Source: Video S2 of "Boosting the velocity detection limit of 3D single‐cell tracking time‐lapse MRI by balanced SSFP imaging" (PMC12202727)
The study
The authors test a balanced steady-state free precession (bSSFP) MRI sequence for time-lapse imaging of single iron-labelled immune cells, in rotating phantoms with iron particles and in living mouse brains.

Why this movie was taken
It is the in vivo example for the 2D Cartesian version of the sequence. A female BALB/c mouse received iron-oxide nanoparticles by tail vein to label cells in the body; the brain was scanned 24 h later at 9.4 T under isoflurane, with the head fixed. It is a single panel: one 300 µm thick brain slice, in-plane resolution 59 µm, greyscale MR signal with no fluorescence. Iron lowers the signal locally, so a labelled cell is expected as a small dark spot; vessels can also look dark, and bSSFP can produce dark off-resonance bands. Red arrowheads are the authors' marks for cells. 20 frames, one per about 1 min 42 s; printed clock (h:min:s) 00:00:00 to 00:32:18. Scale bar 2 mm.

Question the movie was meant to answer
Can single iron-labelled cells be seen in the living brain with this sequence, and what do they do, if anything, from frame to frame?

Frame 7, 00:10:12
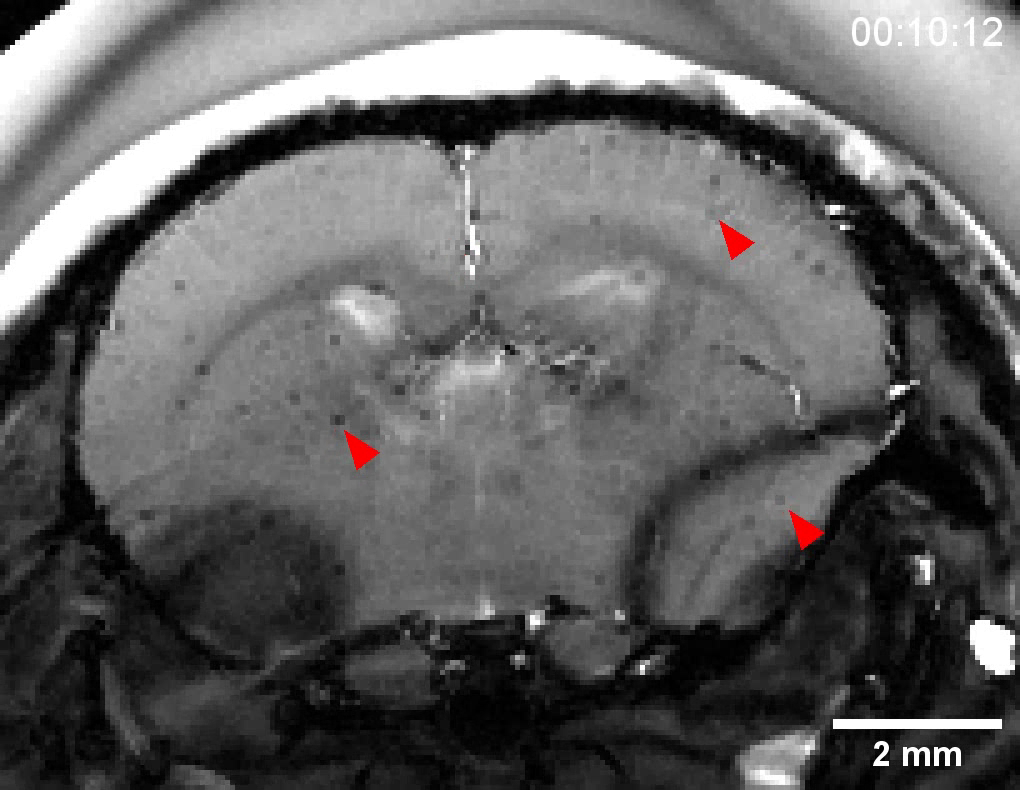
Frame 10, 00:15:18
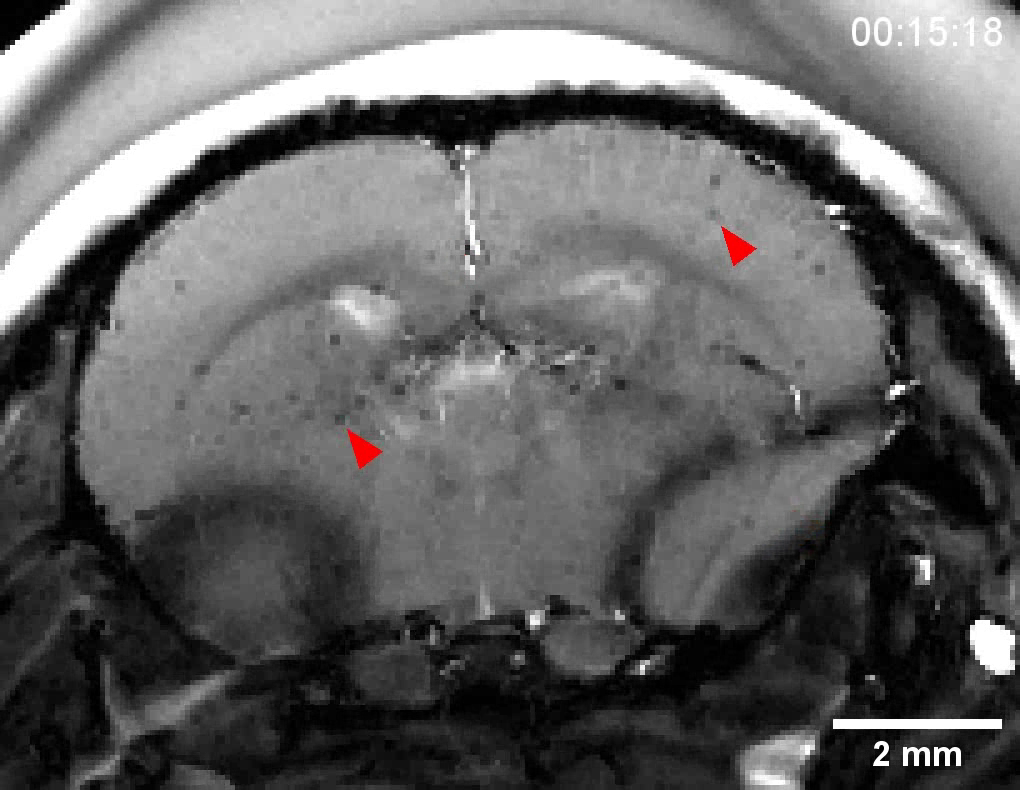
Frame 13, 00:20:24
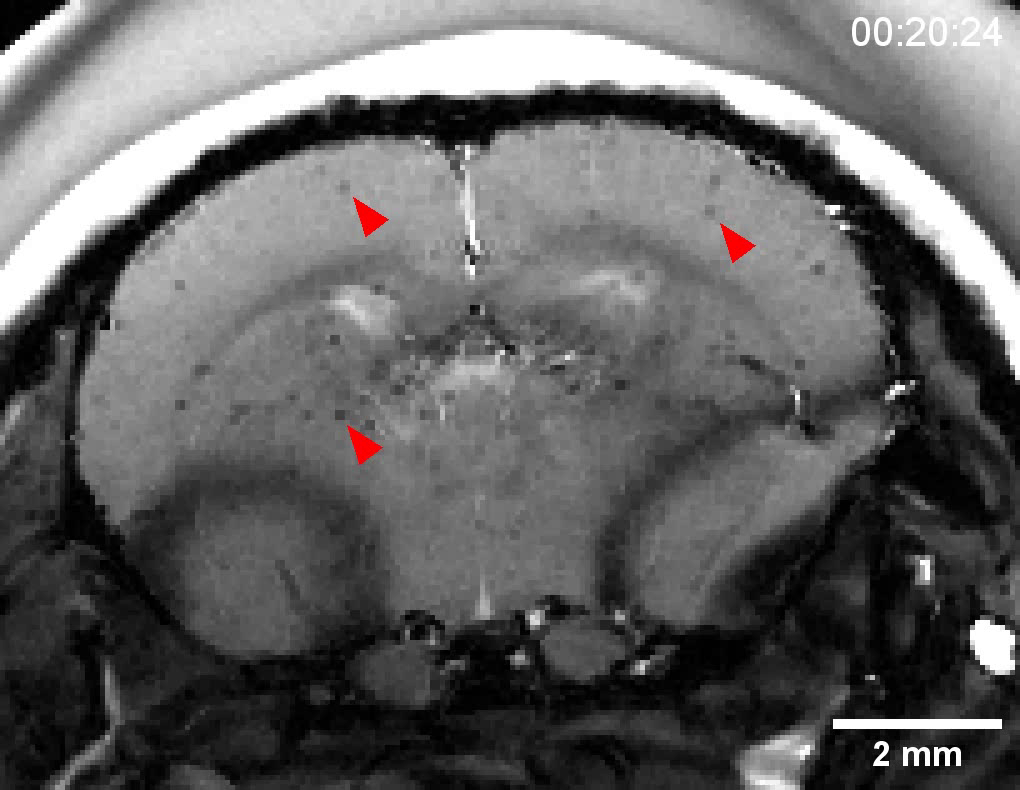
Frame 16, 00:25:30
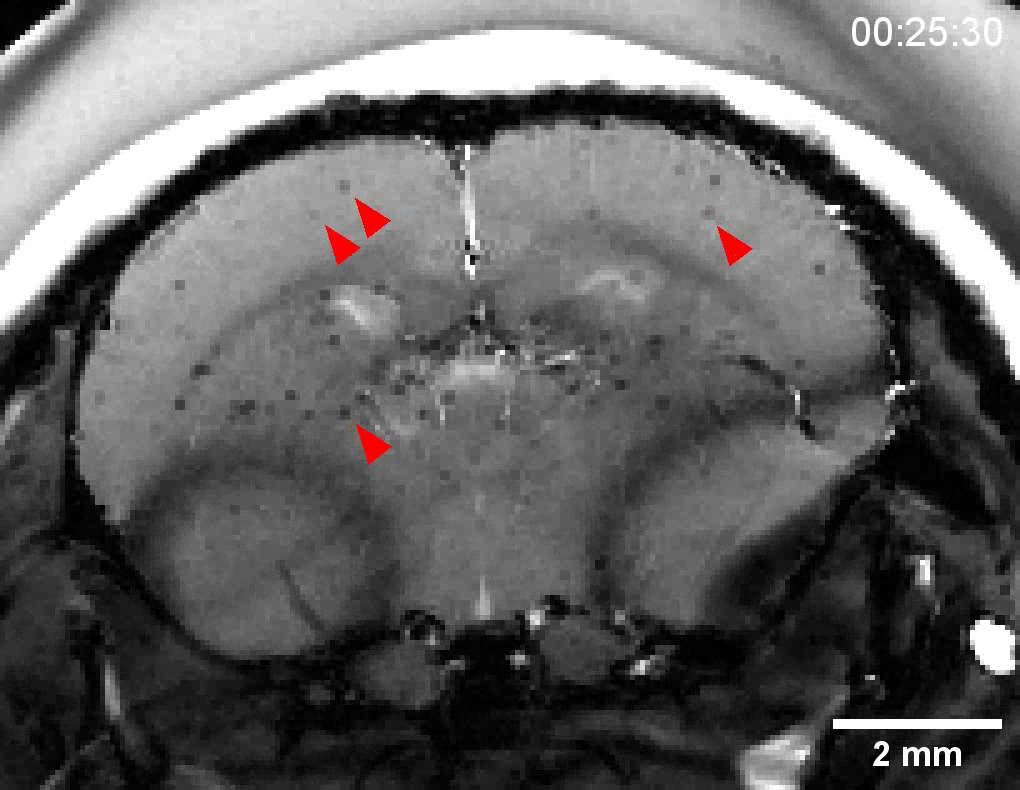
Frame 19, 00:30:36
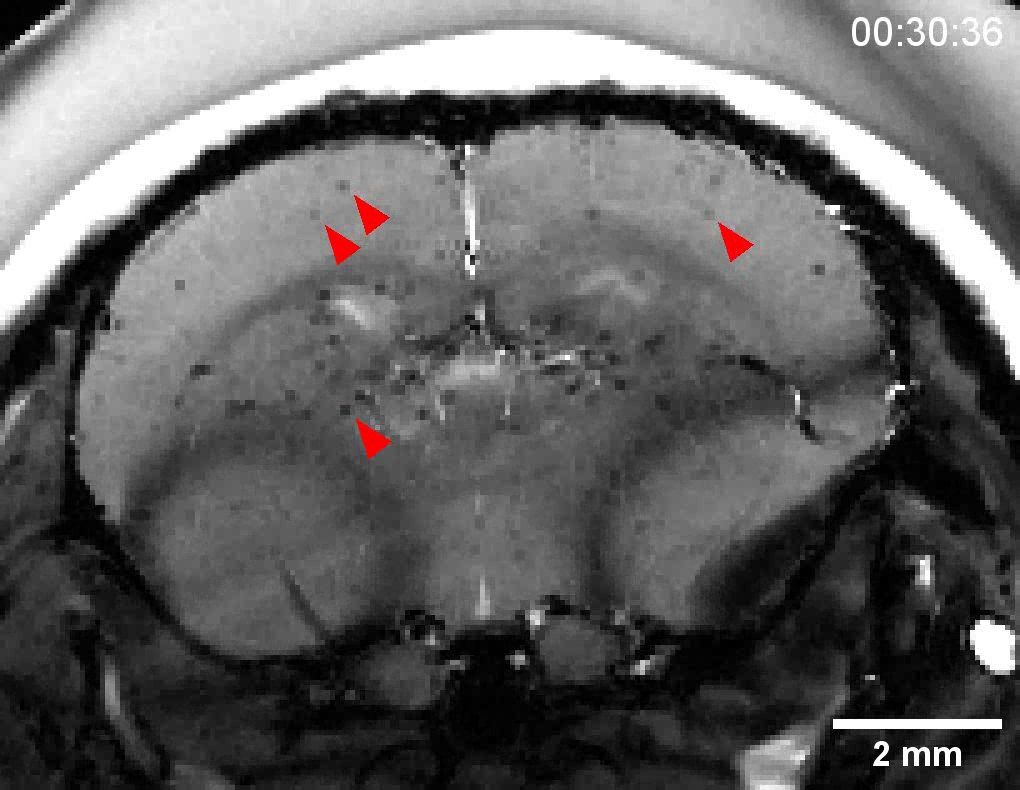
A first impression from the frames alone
One deep labelled cell keeps a slow dorsomedial heading for over 20 min. Frames: successive sub-voxel steps add up to almost three voxels (about 175 µm in 22 min, about 8 µm/min) while neighbouring spots move much less. Known: intravascular patrolling monocytes crawl at about 10 µm/min elsewhere. Inference: a phagocyte is crawling along a vessel wall, or less likely along a perivascular space. The steady heading would fit a path confined by one vessel. Rivals: local drift of up to 45 µm, successive unmasking of neighbouring fixed spots, or a moving dark lobe of a fixed dipole as the background frequency drifts.

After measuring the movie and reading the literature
A deep-brain labelled cell seems to creep steadily
One dark iron-like spot deep in a living mouse brain crept steadily in one direction, about 0.17 mm in half an hour, which fits a labelled white blood cell crawling along a small vessel, although a slow shift of the scanner's magnetic field has not been fully ruled out.

First, what could not be settled. Proof that this is a crawling cell needs a phase-cycled or gradient-echo repeat, a vessel map and cell identification, and none exists in these files. My search for a vessel along the path found only a diffuse dark strip ahead and nothing behind.

What is seen: a compact dark dot in deep grey matter moves up and towards the midline. After drift correction it covers 141 µm in 22 min (frames 7-20), or 173 µm in 31 min (frames 2-20), about 6 µm/min, with 14 of 18 steps forward. Voxels darken in sequence and recover behind it. Tissue drift is at most 11 µm from frame 7 on. It is 1 of 44 unique tracked spots: 31 shift under one voxel, and of the 3 that shift two or more, only this one was tracked in at least 17 frames. The first reader's 175 µm is closer to the arrowhead's shift.

What speaks against a cell of its own: a dark off-resonance band sweeps across the brain, roughly along the dot's heading. Displacement correlates with band position at 0.99, but with plain time at 0.988, so this cannot separate them. Twelve of 13 spots that shift a voxel or more go dorsally, and the nearest neighbour drifts the same way by about half. A shared cause, from the field or from slow through-plane drift, may therefore add to the motion.

What speaks for it: 5 of 7 near neighbours do not follow. More than half of the travel comes while local background is flat. A simulated fixed iron dipole hardly shifts away from the band for likely field directions, although its tissue and iron values are assumed. The dot never lengthens, as an oblique vessel would. In another mouse and sequence, 2 of 5 followable marked spots move one way, with different headings, while 2 hold still.

The paper already marks this dot in its movie and reports 38 moving cells at a mean of 19 µm/min, likened to patrolling monocytes. Its Figure 2 shows another cell; Figures 7-9 show 3D data. Monocytes crawling in brain venules of healthy mice are known from microscopy, and slow labelled cells from earlier MRI. What remains new is one cell's path: slower and straighter than tabulated patrolling, with coarse sampling that overstates straightness.

Verdict: the movement in the images is confirmed; a monocyte crawling along a vessel is the best reading at about 0.5. It is a modest, ordinary case.

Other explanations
1. Fixed dipole whose dark lobe moves with frequency drift (about 0.15). For: estimated band normal about 63 deg (hand-placed ring centre) against heading 50-62 deg; r = 0.99 with band position (time gives 0.988; increments 0.45); dorsal bias in 12 of 13 shifting spots; neighbour (70.5,80). Against: 5 of 7 near neighbours under the same drift do not follow; bSSFP simulation gives under 0.1 voxel shift away from the band for B0 across the slice or 30 deg tilted, about 1 voxel at the band, and up to 1.75 voxels only with B0 in plane near the band. T1, T2, iron moment, B0 direction are assumed; gradient fits were unstable in frames 12-14. 
2. Slow through-plane drift past oblique vessels (about 0.1). For: would give a shared dorsal bias; through-plane drift cannot be measured in one slice. Against: a vessel tilted enough to shift this far would look long in a 300 µm slice; the spot stays about 2 voxels wide. 
3. Successive unmasking of fixed spots (about 0.07). For: displayed images are minimum projections from a 4x finer grid, which steps positions. Against: several adjacent voxels darken in order and recover behind. 
4. In-plane tissue drift (about 0.02): at most 11 µm in frames 7-20. 
5. Perivascular or tissue-migrating phagocyte: not separable here; within the 0.65.

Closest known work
Nearest: PMC12202727 (source, opened): marks this cell and reports the pooled speed. Left as new: only this one cell's measured path, its roughly 31 min duration and its straightness. 
PMC6015069 (opened at search passages): gradient-echo time-lapse MRI of slow labelled intravascular cells in mouse brain, attributed to patrolling monocytes; 8 min frames; no single-cell straightness in the passages read. 
PMC13731571 (opened at search passages): a labelled cell moving several voxels at about 0.2 µm/s in mouse brain. 
PMC7062284 (opened at search passages): optical imaging of CX3CR1-GFP cells crawling in brain venules of naive mice, also against flow; through a cranial window, not deep. 
PMC5332504 (opened at search passages): spinal cord two-photon; naive mouse has few crawlers with very limited displacement, up to 100-200 µm after immunisation. A partial contrast. 
PMC5742122 (opened at search passages): patrolling 9-36 µm/min, lengths about 80-250 µm, confinement ratio 0.10-0.63. Present track slower and straighter, but coarse sampling raises straightness. 
PMC8485030 (not opened): review on Levy-like patrolling.

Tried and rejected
Low-threshold spot detection gave hopping tracks and was replaced by gated tracking. A check printed nothing; a check stopped on an argument error and was rerun as a check. Other apparent movers at (60,65), (67,37), (115,29), (85,50) look like hand-offs, gaps or ringing on zoom, so no claim is made on them, but their dorsal bias is counted against my reading. Band-gradient fits had the offset at its bound and ranged 0.6-3.5 Hz/voxel. Vessel search along the path found no line. Automatic tracks in Video S4 are noise-dominated (median net 3 px); only author-marked spots are used.

